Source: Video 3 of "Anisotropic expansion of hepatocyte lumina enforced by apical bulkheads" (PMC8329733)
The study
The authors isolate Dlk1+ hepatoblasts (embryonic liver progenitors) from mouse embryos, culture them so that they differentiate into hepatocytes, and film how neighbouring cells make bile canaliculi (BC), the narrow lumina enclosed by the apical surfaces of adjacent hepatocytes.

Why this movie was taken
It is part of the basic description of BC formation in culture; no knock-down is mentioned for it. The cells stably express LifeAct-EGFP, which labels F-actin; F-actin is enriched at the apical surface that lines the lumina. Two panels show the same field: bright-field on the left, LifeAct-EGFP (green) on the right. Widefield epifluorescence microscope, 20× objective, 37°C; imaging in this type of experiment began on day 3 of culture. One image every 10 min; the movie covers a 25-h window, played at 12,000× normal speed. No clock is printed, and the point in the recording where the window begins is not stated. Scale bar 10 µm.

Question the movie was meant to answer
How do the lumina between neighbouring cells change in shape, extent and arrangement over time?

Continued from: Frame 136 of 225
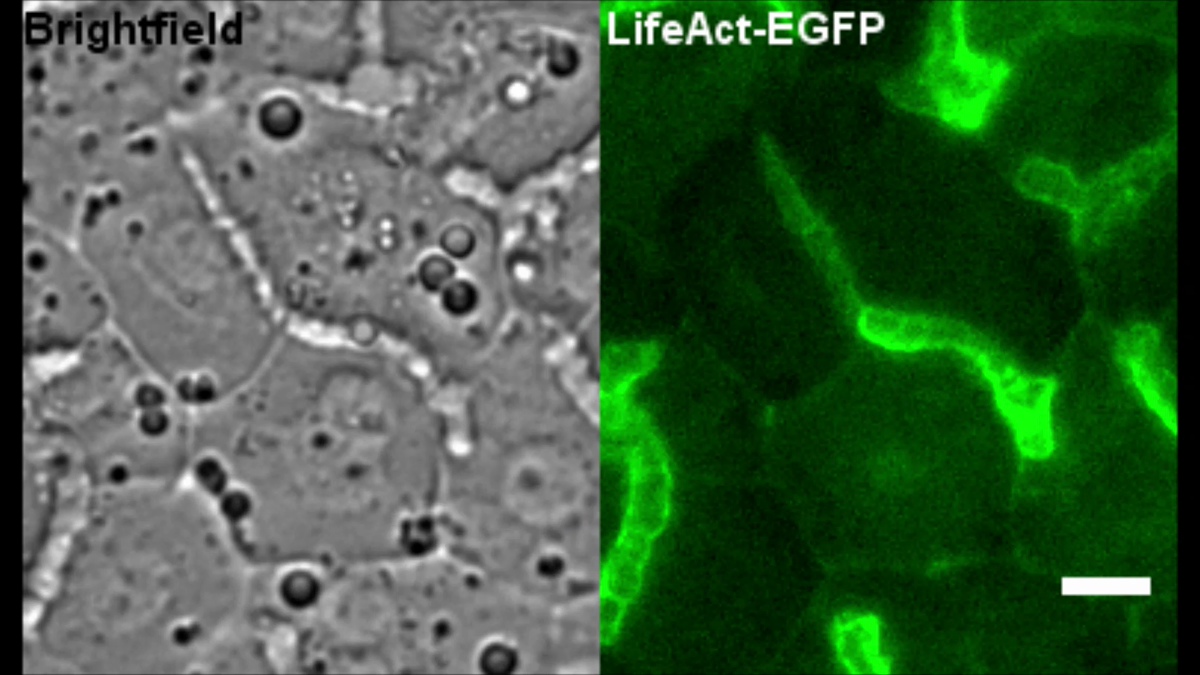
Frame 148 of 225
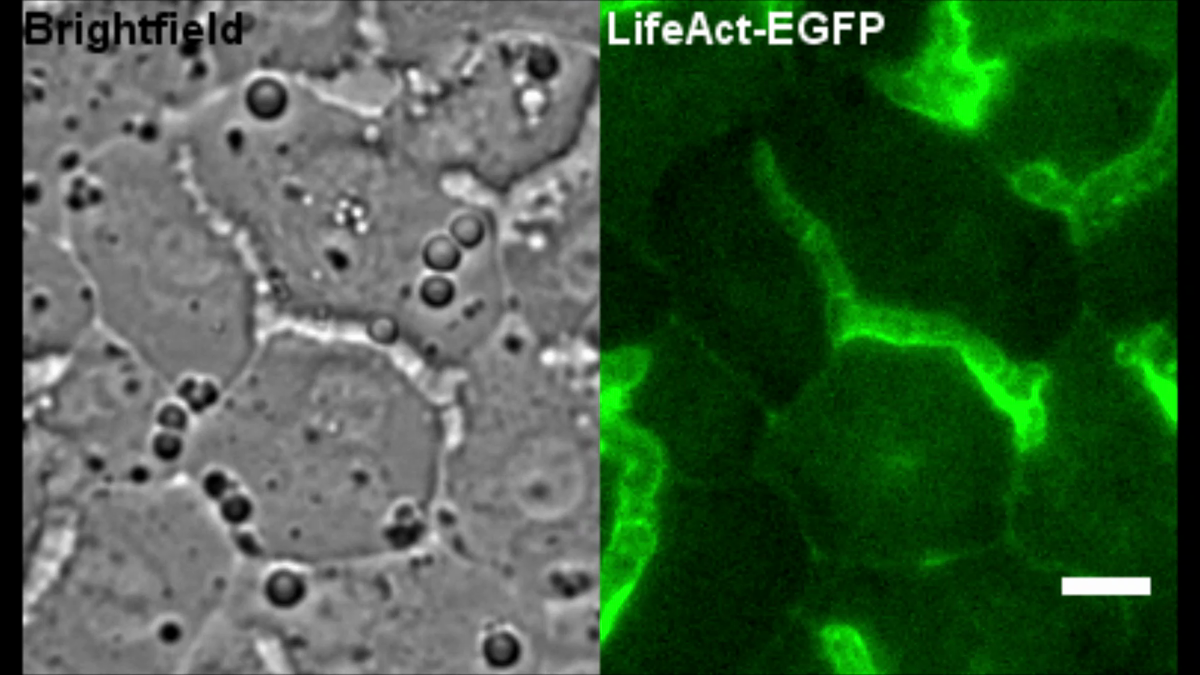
The hepatocytes are remodelling the three-cell junction so that the central cell's two lumina may be joining. Over about 80 minutes, the blunt actin cap that closed the lower lumen's facing end first persists, then, from about midway, breaks up. By the last image, the upper lumen's outer LifeAct-lined wall runs past the old cap to the lower lumen's corner, enclosing a small triangular space where the flanking neighbours' border arrives, and the phase-bright lumen looks continuous around the bend.

This is the strongest sign of remodelling toward fusion so far: the cells have probably rearranged their junctions so that all three border an apical space. Yet an actin-rich bar still lies between this space and the upper lumen, and an oblique strand between it and the lower lumen, so it may be a small closed pocket, and fluid exchange is not shown.

The upper lumen changes from straight to gently bowed, as expected if the junction is being pulled sideways; small knobs that come and go on its outer side look like brief blebs into the upper neighbour. The lower lumen's flared end slims again, so its opening was temporary. In the refilled lumen the main arm shrinks and rounds into a bulb behind an actin-rich neck, while the side spur draws down to a fine point.

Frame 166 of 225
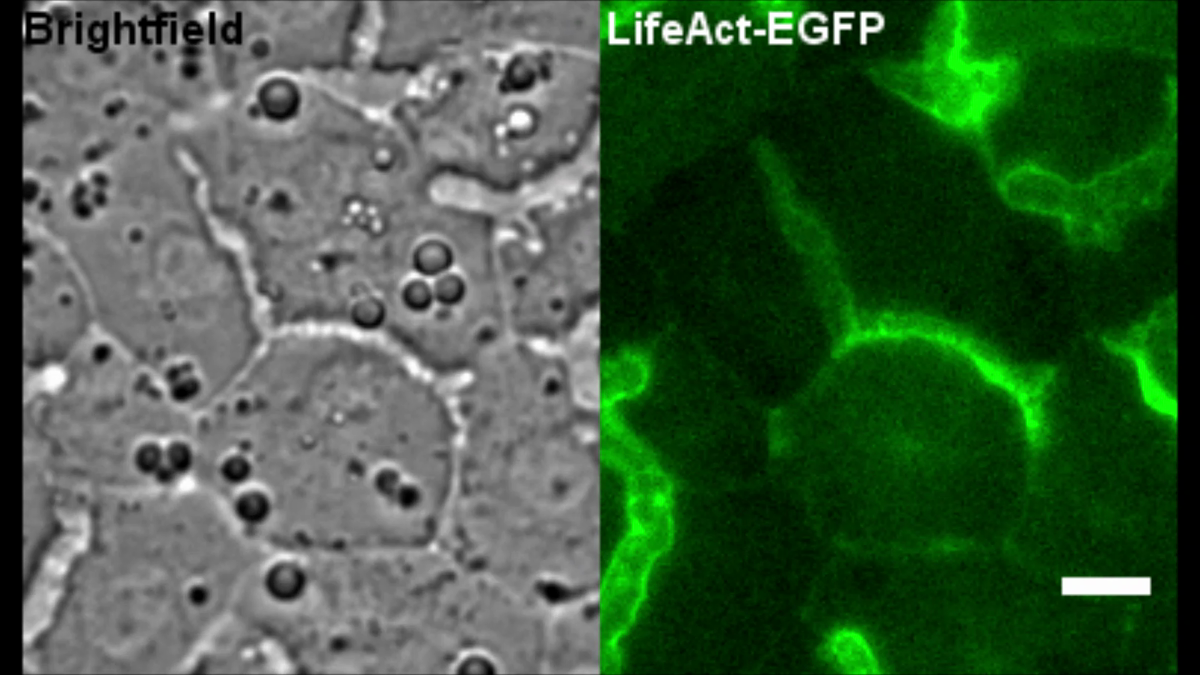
The hepatocytes are emptying the central cell's lower lumen while another lumen absorbs its rounded lobe. Over about two hours the lower lumen's LifeAct-lined walls close into a thin arch, its outer width falling from about 4 to 3.5 µm, its knob slims, and bright-field leaves only a fine beaded line. The lower neighbour bulges up against it, as expected if luminal pressure drops relative to that cell's pressure or cortical tension.

The upper lumen instead keeps its length and becomes more continuous in bright-field. Partway through, it throws out a cluster of small LifeAct-outlined blebs into the upper neighbour, gone by the next image, so its pressure probably rises or its cortex weakens briefly. Fluid could have passed through the new node, but loss elsewhere is equally possible: actin still crosses the node, then the walls pinch together, so fusion remains unproven.

In the refilled lumen the actin-rich neck disappears from about midway, and lobe and body share one outline around a broad phase-bright tube. This is clearer evidence of compartments merging, probably by unfolding of the apical membrane at the neck.

A small actin patch on the lower neighbour's far border flickers and is brighter in some images. It has been there on and off since the start without a visible lumen, so it is probably a contact fold rather than a new apical site.

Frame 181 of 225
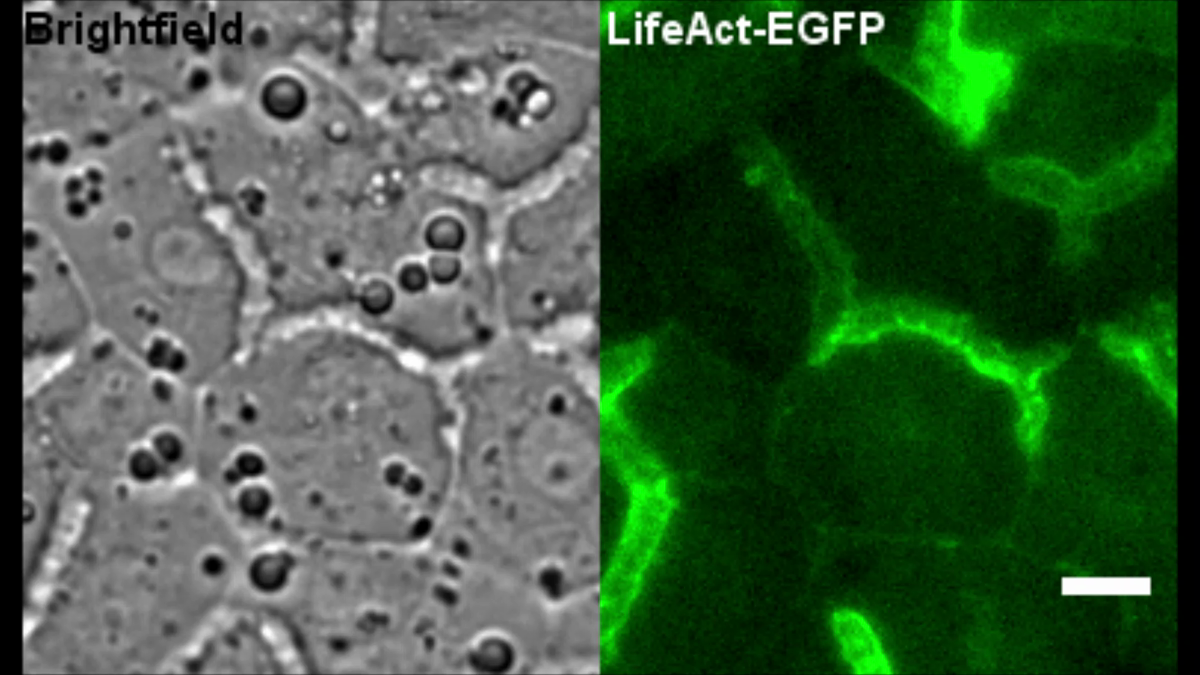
The hepatocytes are widening the upper lumen and extending it into a corner along the third cell border, while a partition still closes it off from the lower one. Over about 100 minutes the upper lumen swells clearly in LifeAct and bright-field, and its base grows a short arm between the upper and lower neighbours. Small buds appear on its outer side in single images, as expected of inward blebs in a pressurised lumen. The lower lumen reopens only slightly, mostly at the end.

In the last images an oblique LifeAct-rich strand runs from the central cell's corner to the lower neighbour's wall, and bright-field shows a dark line in the same place between the lower shaft and the upper lumen with its new arm. The lumina therefore lie side by side but still look separate, which argues against fluid already being shared and suggests that the upper lumen is filling by its own secretion.

At the far end, the two prongs along diverging borders sharpen. The thinner one points toward a neighbouring lumen, but a gap remains. This may be early branching, or a stretched fold.

On the central cell's opposite side, the refilled lumen slims into a smoother Y. Its lower arm lengthens from about 5 to 7 µm along the border between the central cell and its neighbour. The actin patch on the lower neighbour's far border fades, as expected of a passing contact fold.

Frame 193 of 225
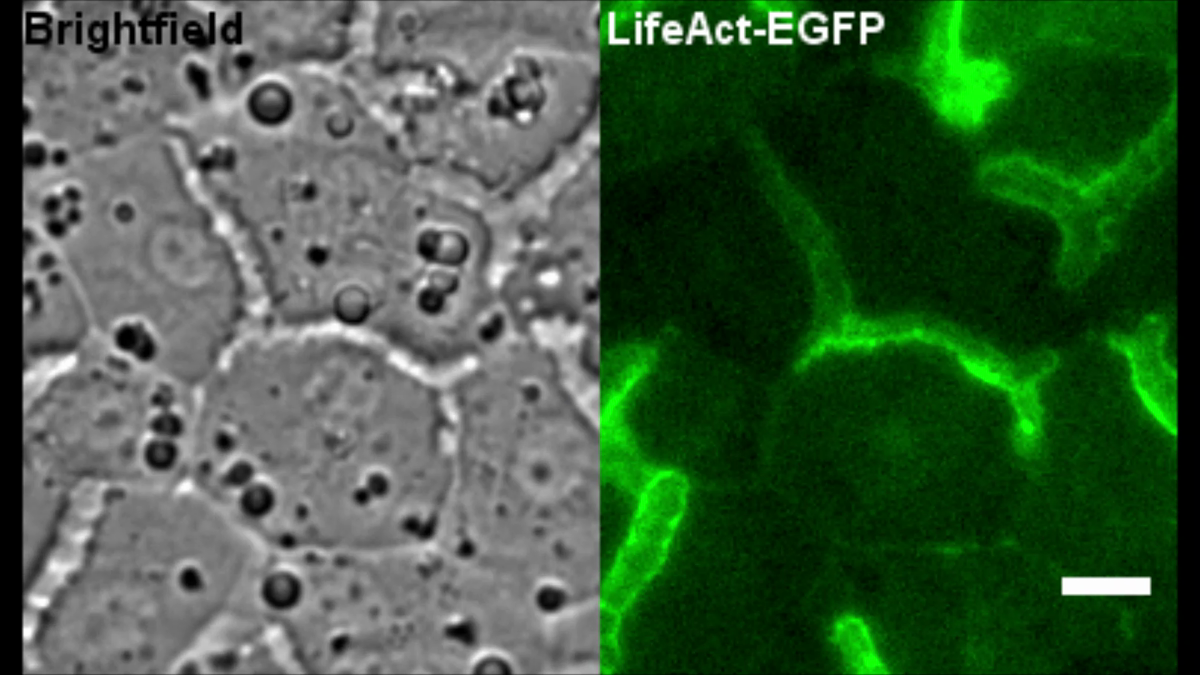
The hepatocytes are rearranging the node so that the third-cell arm now lines up with the lower shaft. Over about 80 minutes the lower lumen first widens a little further, to about 4 µm, then slims to about 3.4 µm in the second half. The oblique partition that separated it from the upper lumen shortens to an actin-rich spot at the central cell's corner, and in bright-field the dark line gives way as arm and shaft join into one phase-bright arch with the upper lumen standing on it.

The brightest actin line, running unbroken along the underside of this arch, is probably the lower neighbour's own apical cortex, because that cell carries the most reporter. It faces both other cells, so it would be the far wall of a three-way junction rather than a barrier. What might still close the upper lumen is the spot at the central cell's corner, so open flow remains unproven.

The upper lumen tapers and straightens but stays phase-bright; small actin-outlined bumps on its side come and go within tens of minutes, like inward blebs retracted by the cortex.

Both far-end prongs persist, which favours early branching over a passing fold. Yet the thinner one has not crossed the gap, and the other becomes pinched pockets in bright-field, perhaps where apical membranes press together.

The refilled, Y-shaped lumen's lower arm lengthens from about 7 to 11 µm and opens, matched by a brighter bright-field space, which suggests real branch growth along the border.

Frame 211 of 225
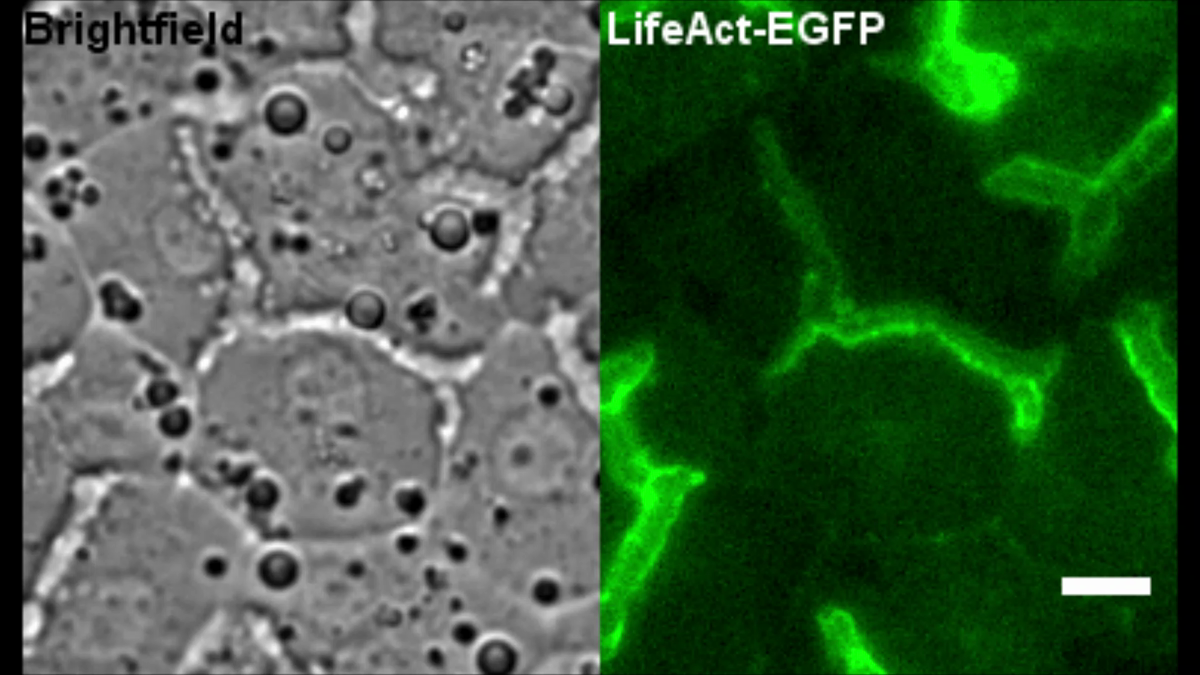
The hepatocytes are opening the three-way node and turning the lower lumen's far end into a more clearly hollow branch. Over about two hours the third-cell arm persists and lengthens slightly, and the actin strand at the central cell's corner fades: by the last image no separate strand can be made out between the upper lumen and the arch, only the lower neighbour's continuous apical wall beneath both. Bright-field shows the upper lumen's grey interior resting directly on the arch, though faint irregularities remain. An open three-way lumen is now the more likely reading, but flow is not shown, and a thin partition could escape detection in widefield. The upper lumen itself becomes slimmer and more irregular, perhaps through fluid loss or cortical contraction.

At the far end, the pockets that looked pinched in bright-field merge into a more continuous phase-bright band along the side border, mainly in the second half. By the end, the brighter prong's LifeAct-lined walls enclose a small open space, and the other prong has broadened at its base. This supports real branching, though neither prong has joined a neighbouring lumen.

On the central cell's opposite side, the Y-shaped lumen's lower arm keeps its length and rounds into a pocket behind an actin-rich neck, while its upper right arm shows a row of regularly spaced bars, like bulkheads. A broad lumen beyond the flanking neighbours loses its rounded end late and carries a small bright tip along a cell border in the last image, perhaps a new extension or just a bleb.

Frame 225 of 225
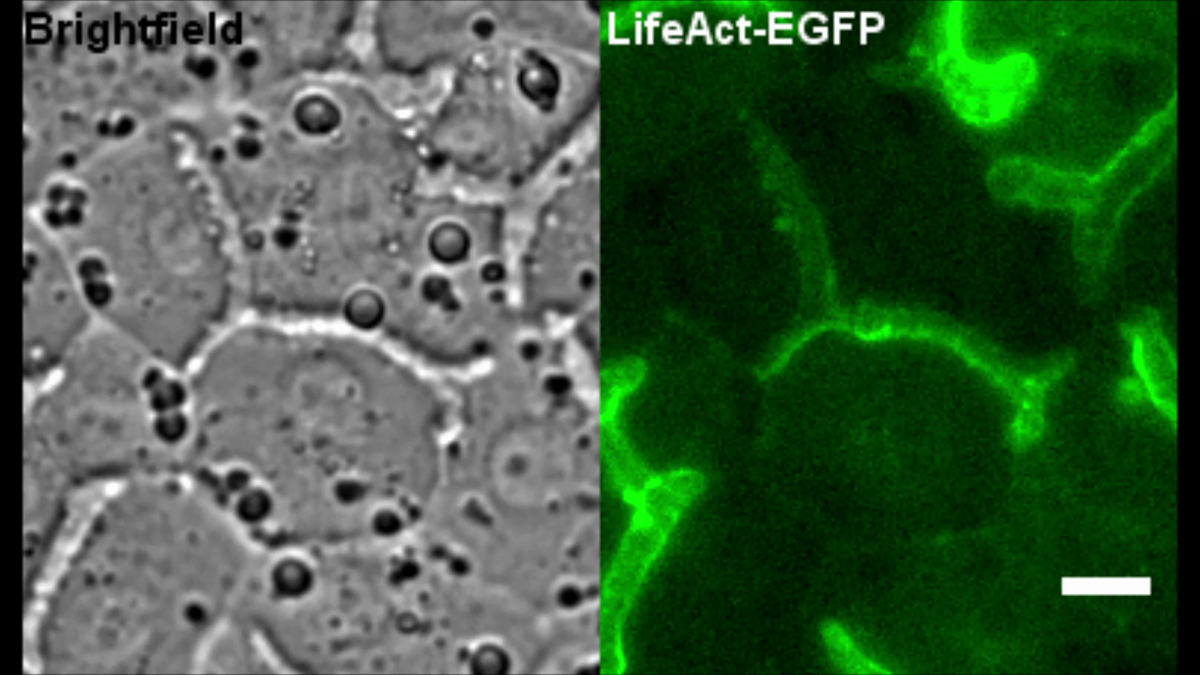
The hepatocytes are smoothing the central cell's lumina into a three-way junction that looks open, while the far-end branch loses volume. Over about 90 minutes the angular node relaxes into an even arch, with the third-cell arm in line with the lower shaft and the upper lumen meeting it broadly. Tension along the apical cortex could straighten it this way. The bright actin line along the arch is probably the lower neighbour's apical cortex, the far wall of the junction; no distinct actin strand now closes the upper lumen's base, and bright-field is continuous there. The three cells therefore probably share one lumen, although a faint partition cannot be excluded and flow is not shown.

Blebs keep appearing on the upper lumen's outer side, so it probably still holds pressure. At the far end both prongs persist, but the brighter one's open space shrinks and its phase-bright link to the shaft pinches. Neither prong crosses to a neighbouring lumen.

The bright tip on the broad lumen is gone in the next image and leaves only a blunt corner, so it was a bleb rather than an extension. The Y-shaped lumen's lower arm becomes straighter and longer, about 13 µm, the steadiest branch growth in this field. A small LifeAct-outlined bud appears late on another lumen and lasts to the end; it could be an inward bleb, though a dark droplet lies close by.

Overall, these lumina keep their border positions for a day while volume, side pockets and connections keep changing.

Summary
Neighbouring hepatocytes enclose canaliculi between their actin-rich apical surfaces. Secreted fluid, cortical tension, junctions and probably transverse bulkheads set each lumen's shape. Times run from the start of the window.

At 0 h the central cell shares two elongated lumina with its neighbours, closed off from each other by a gap of about 6 µm. By 6 h the gap is little over 1 µm, the lower lumen is smoother and the upper one slimmer. One neighbouring lumen collapses at about 8 h, then refills by 10.5 h, so volume loss is reversible. The two central lumina touch by about 13.5 h. Between about 15.5 and 16.5 h the actin cap between them breaks up, and the three-cell junction becomes a node. Breaking the cap does not yet open a channel: the lower lumen narrows by 18.5 h, and at 20 h an oblique actin strand, matched by a dark line in bright-field, still separates it from the upper lumen and the upper lumen's new arm along the third border. From about 21 h this arm lines up with the lower shaft, and by about 23.5 h the strand is no longer visible. At 25 h the node is a smooth three-way arch, probably open, though flow is not shown. The lower lumen's far end keeps two prongs, and the refilled lumen becomes a Y whose lower arm grows from about 5 to 13 µm between 18 and 25 h. No lumen visibly arises from nothing.

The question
The movie answers this partly. Shape changes are clear: irregular, knobbly lumina become smoother, narrower tubes (frames 1, 54, 225), the lower shaft slimming from about 4.7 to 3.7 µm, with small reversals on the way (111, 123, 166, 186). Extent also changes: the lower lumen's actin-lined path, including its new arm and prong, grows from about 26 to 40 µm, and the Y's lower arm lengthens steadily (166–225). Arrangement shifts from separate end-to-end segments (1, 54) to touching (123), a partitioned node (148–186) and then a three-way junction (189–225) with a forked far end (148–225). Merging of lobes is clearest in the refilled lumen (148–166). Joining of the central lumina is probable by the end but not proven; first lumen formation and fluid flow are not shown.

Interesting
1. Transverse actin bars cross the lumina (frames 1–10, 205–211), and some keep their places for most of an hour. They match apical bulkheads, which tie opposing cells together and bear load, and which are rarer in the connected canaliculi of late embryonic liver (PMC9930133). The bars are clear, their structure here is not. Imaging ZO-1 with LifeAct would show whether they are bulkheads and whether those near a node disappear before the lumina join.

2. One lumen collapses within about 20 minutes and refills over two hours while others stay open (frames 70–94), and other lumina bleb repeatedly into a neighbour (10, 157, 187). Blebs suggest pressure, as after fluid injection (PMC9930133); the collapse suggests contraction, known in hepatocyte cultures (PMC4867683), or a leak and reseal. The volume change is fairly certain, the cause is not. Imaging a fluorescent bile-acid analogue with a myosin reporter every minute, with and without ROCK inhibition, would separate expulsion from leakage.

3. The central lumina join, if they do, at a three-cell junction, in two steps hours apart: the cap breaks (frames 141–148), then a remaining partition shrinks (184–211). Three-cell junctions may act as gates for network formation. Confidence is moderate and rests on one site. ZO-1 and tricellulin imaging, plus photobleaching a luminal dye on one side, would show whether and when the junction opens.

